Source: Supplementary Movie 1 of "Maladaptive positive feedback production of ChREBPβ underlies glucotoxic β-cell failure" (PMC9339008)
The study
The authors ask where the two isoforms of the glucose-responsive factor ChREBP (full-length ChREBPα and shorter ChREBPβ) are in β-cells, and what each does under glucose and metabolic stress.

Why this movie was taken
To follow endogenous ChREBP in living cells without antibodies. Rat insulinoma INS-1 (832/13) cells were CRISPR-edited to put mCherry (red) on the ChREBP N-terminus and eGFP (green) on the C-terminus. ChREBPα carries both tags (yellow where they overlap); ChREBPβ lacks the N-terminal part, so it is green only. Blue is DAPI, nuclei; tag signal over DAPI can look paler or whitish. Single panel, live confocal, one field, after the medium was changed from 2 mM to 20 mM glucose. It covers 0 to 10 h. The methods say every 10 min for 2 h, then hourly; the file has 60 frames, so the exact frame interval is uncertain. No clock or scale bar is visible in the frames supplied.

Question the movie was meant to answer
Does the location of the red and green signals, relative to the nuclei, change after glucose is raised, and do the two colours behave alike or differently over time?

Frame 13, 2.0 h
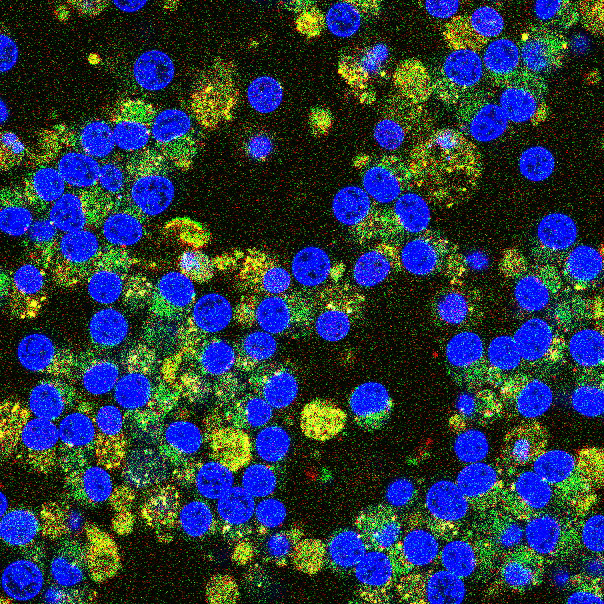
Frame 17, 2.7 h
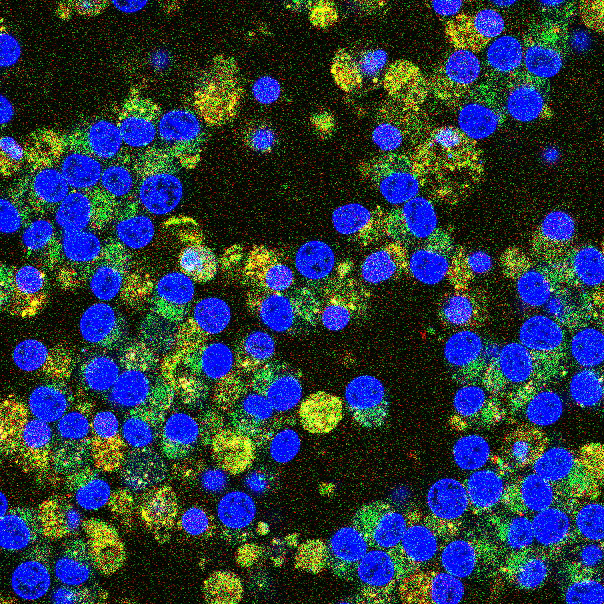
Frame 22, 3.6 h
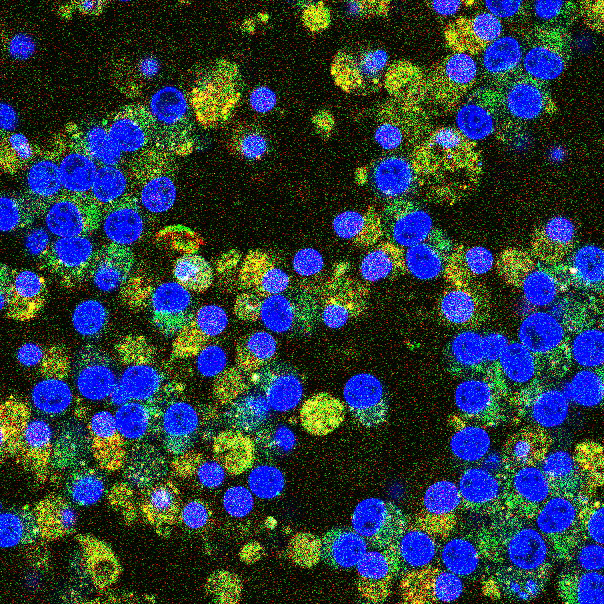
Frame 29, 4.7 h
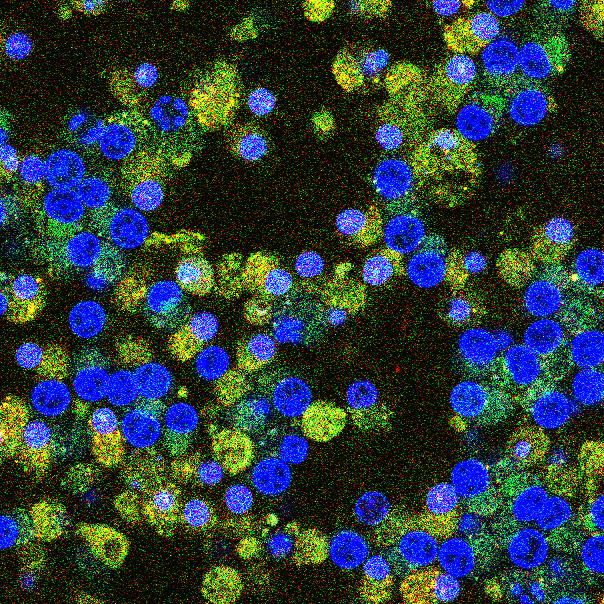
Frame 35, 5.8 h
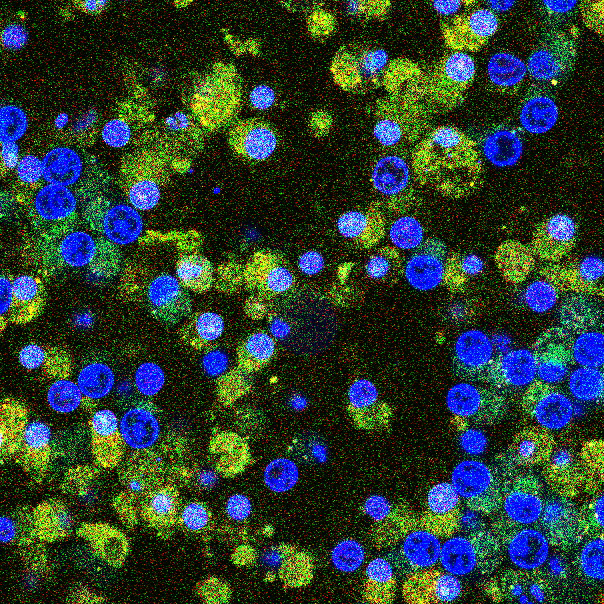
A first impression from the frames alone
Cytoplasm follows a repeated sequence: eGFP-leaning, then mCherry-rich or dual, then slowly eGFP-rich again. Seen: intact cytoplasm leans to eGFP. Around contraction it becomes dual or even mCherry-rich, as in a cell of the central cluster from about 1.9 h. Over hours it drifts back toward eGFP. Inference: the first step takes 10 to 20 minutes, too fast for isoform turnover, so a change in pH, redox state, autofluorescence or fluorophore brightness is likelier. The ratio may then report cell state rather than isoform balance.

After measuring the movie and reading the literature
Dying cells turn yellower; later greening is field-wide
In 35 of 38 tracked cultured beta-cells the cytoplasm shifted from green toward yellow as the nucleus collapsed, while the later return toward green also occurred in 12 of 12 bright yellow bodies present from the start, so it follows movie time more than each cell's collapse.

No unlabelled cells, pH sensor, spectra or death marker exist for this movie, so causes below are inferred; the counts are what was seen.

Over ten hours many nuclei in this field shrink to about half their area. This looks like widespread death. The first reader saw cytoplasm go from green-leaning to red-rich and slowly back to green. Both changes are there, but they are not one per-cell sequence.

The first change is tied to nuclear collapse. Red/green ratio rises in 35 of 38 cells over about 20-40 minutes (35 of 40 if two excluded tracks are restored), while windows before collapse show no rise. 'mCherry-rich' overstates it: early cells reach near-equal red and green, late cells do not. Blue light falls in 36 of 38, green in only 23 and red rises in 24. As a group, the step vanishes once green that varies with blue is removed, even with the blue coefficient fitted on the other half of the field (14 of 38 positive, p=0.18), while borrowed blue values do not remove it.

That mechanism is weaker cell by cell. Only 24 of 38 cells improve, 9 keep a clear rise, 13 overshoot, and green does not fall at all in 15. Loss of green does not track loss of blue across cells (p=0.13). Out-of-focus light near nuclei also has a teal-like colour. I put loss of a blue-linked green component at about 55%; shrinkage, pH and halo may contribute. Calling it NAD(P)H and flavin is reasonable, because beta-cells are bright there and such signals shift in dying tumour cells, but it is untested. Converted dye is another candidate.

The second change follows movie time. It explains post-collapse ratio better than time since collapse (R2 0.49 against 0.11). The strongest control is independent of the tracked cells: 12 of 12 bright yellow bodies present from the start drift green by a similar amount, 9 of 9 when far from event nuclei. Green rises in 10 and red falls in 9, so bleaching alone is not enough; the cause is open. Late-collapsing cells also decline (13 of 17), so some local contribution is possible.

So the reader's caution that the ratio may not report isoform balance is reasonable in this field, but a repeated three-step cell programme is not supported. Fig. 2 and the text score nuclei only; the peer review file adds nothing on this movie. Nearest opened paper is PMC8927414. This is a modest, cautionary finding.

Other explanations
1. Acidification dims eGFP at death (first reader). For: it would raise R/G; green falls in 23/38. Against: group step disappears with the blue-linked term. No pH data. About 15% as main cause, larger as a contributor.
2. Concentration of the yellow material as the cell shrinks, diluting the blue-green share. For: red up in 24/38, and in all 15 cells where green did not fall. Against: median red gain only about 3 grey levels. Could act with (A). About 12%.
3. Out-of-focus light and nuclear halo. For, and not excluded: beyond the nuclear edge on the empty side, green decays more slowly than blue (10 px away at frame 20: R4, G10, B6), a teal-like colour that would shrink with the nucleus; the step falls to +0.19 at 8 px. Against: it is still 29/38 there. Ordinary in-focus chromatin DAPI is green-poor (intact nuclei G 19-28 with B above 210, saturated). About 10%.
4. Green-only ChREBPβ-eGFP lost while blue light is lost separately. Against: needs eGFP and blue to co-vary before death. About 5%.
5. Isoform turnover. Against: 20-40 min step; shared drift in 12/12 bodies already yellow. Under 3%.
6. Background or clipping. Against: offsets and sham windows. Neighbour mixing remains possible in crowded cells.

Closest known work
Nearest: PMC8927414 (opened). Live tumour cells given staurosporine, cisplatin or H2O2 show FAD/NAD(P)H rising from 0.5 h or over hours. Same: blue and green cofactor signals shift in dying cells. Differs: two-photon, no ChREBP tags, no alignment to nuclear collapse, no red/green tag ratio.
PMC2491326 (opened): rat beta-cells are bright at FAD (488/525) and NAD(P)H (350/450) settings, changed by nutrients. Same: beta-cell light in the eGFP and DAPI bands. Differs: flow cytometry, no death time course.
PMC6392149 (opened): Hoechst, and by citation DAPI, photoconverts to a green emitter that mimics GFP. Differs: nuclear, laser-induced.
PMC6829896 (opened in part): EGFP redding, opposite in direction to the late drift.
PMC9142839 (opened): NAD(P)H and FAD change without loss of viability.
PMC4207750, PMC6961211 (not opened): tandem green-red pH reporters, relevant to rival 1.
Left as new: only the alignment of tag ratio to nuclear collapse in this reporter line (35/38) and its separation from the field-wide drift (12/12 bodies).

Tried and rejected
A return to green specific to collapse: rejected, though late contractors also decline in 13/17. Background offset: rejected. Red bleaching alone as cause of drift: not sufficient, since green rises in 10/12 bodies and red falls in 9/12. Red gain alone as cause of the step: 24/38. Green loss alone: 23/38, and 15/38 go against it. Direct per-cell link of green loss to blue loss: not found, p=0.13. Halo: not rejected, only limited. Two hand-placed ROIs failed as controls and were replaced by the automatic set of 27 bodies, 12 usable to the end (a check crashed before finishing this part). Tracks 71 and 86 dropped: 71 lies near the lower edge and moved against the trend, 86 has an unstable area trace and also moved slightly against it; with them the count is 35/40. Other movies cannot test the claim.

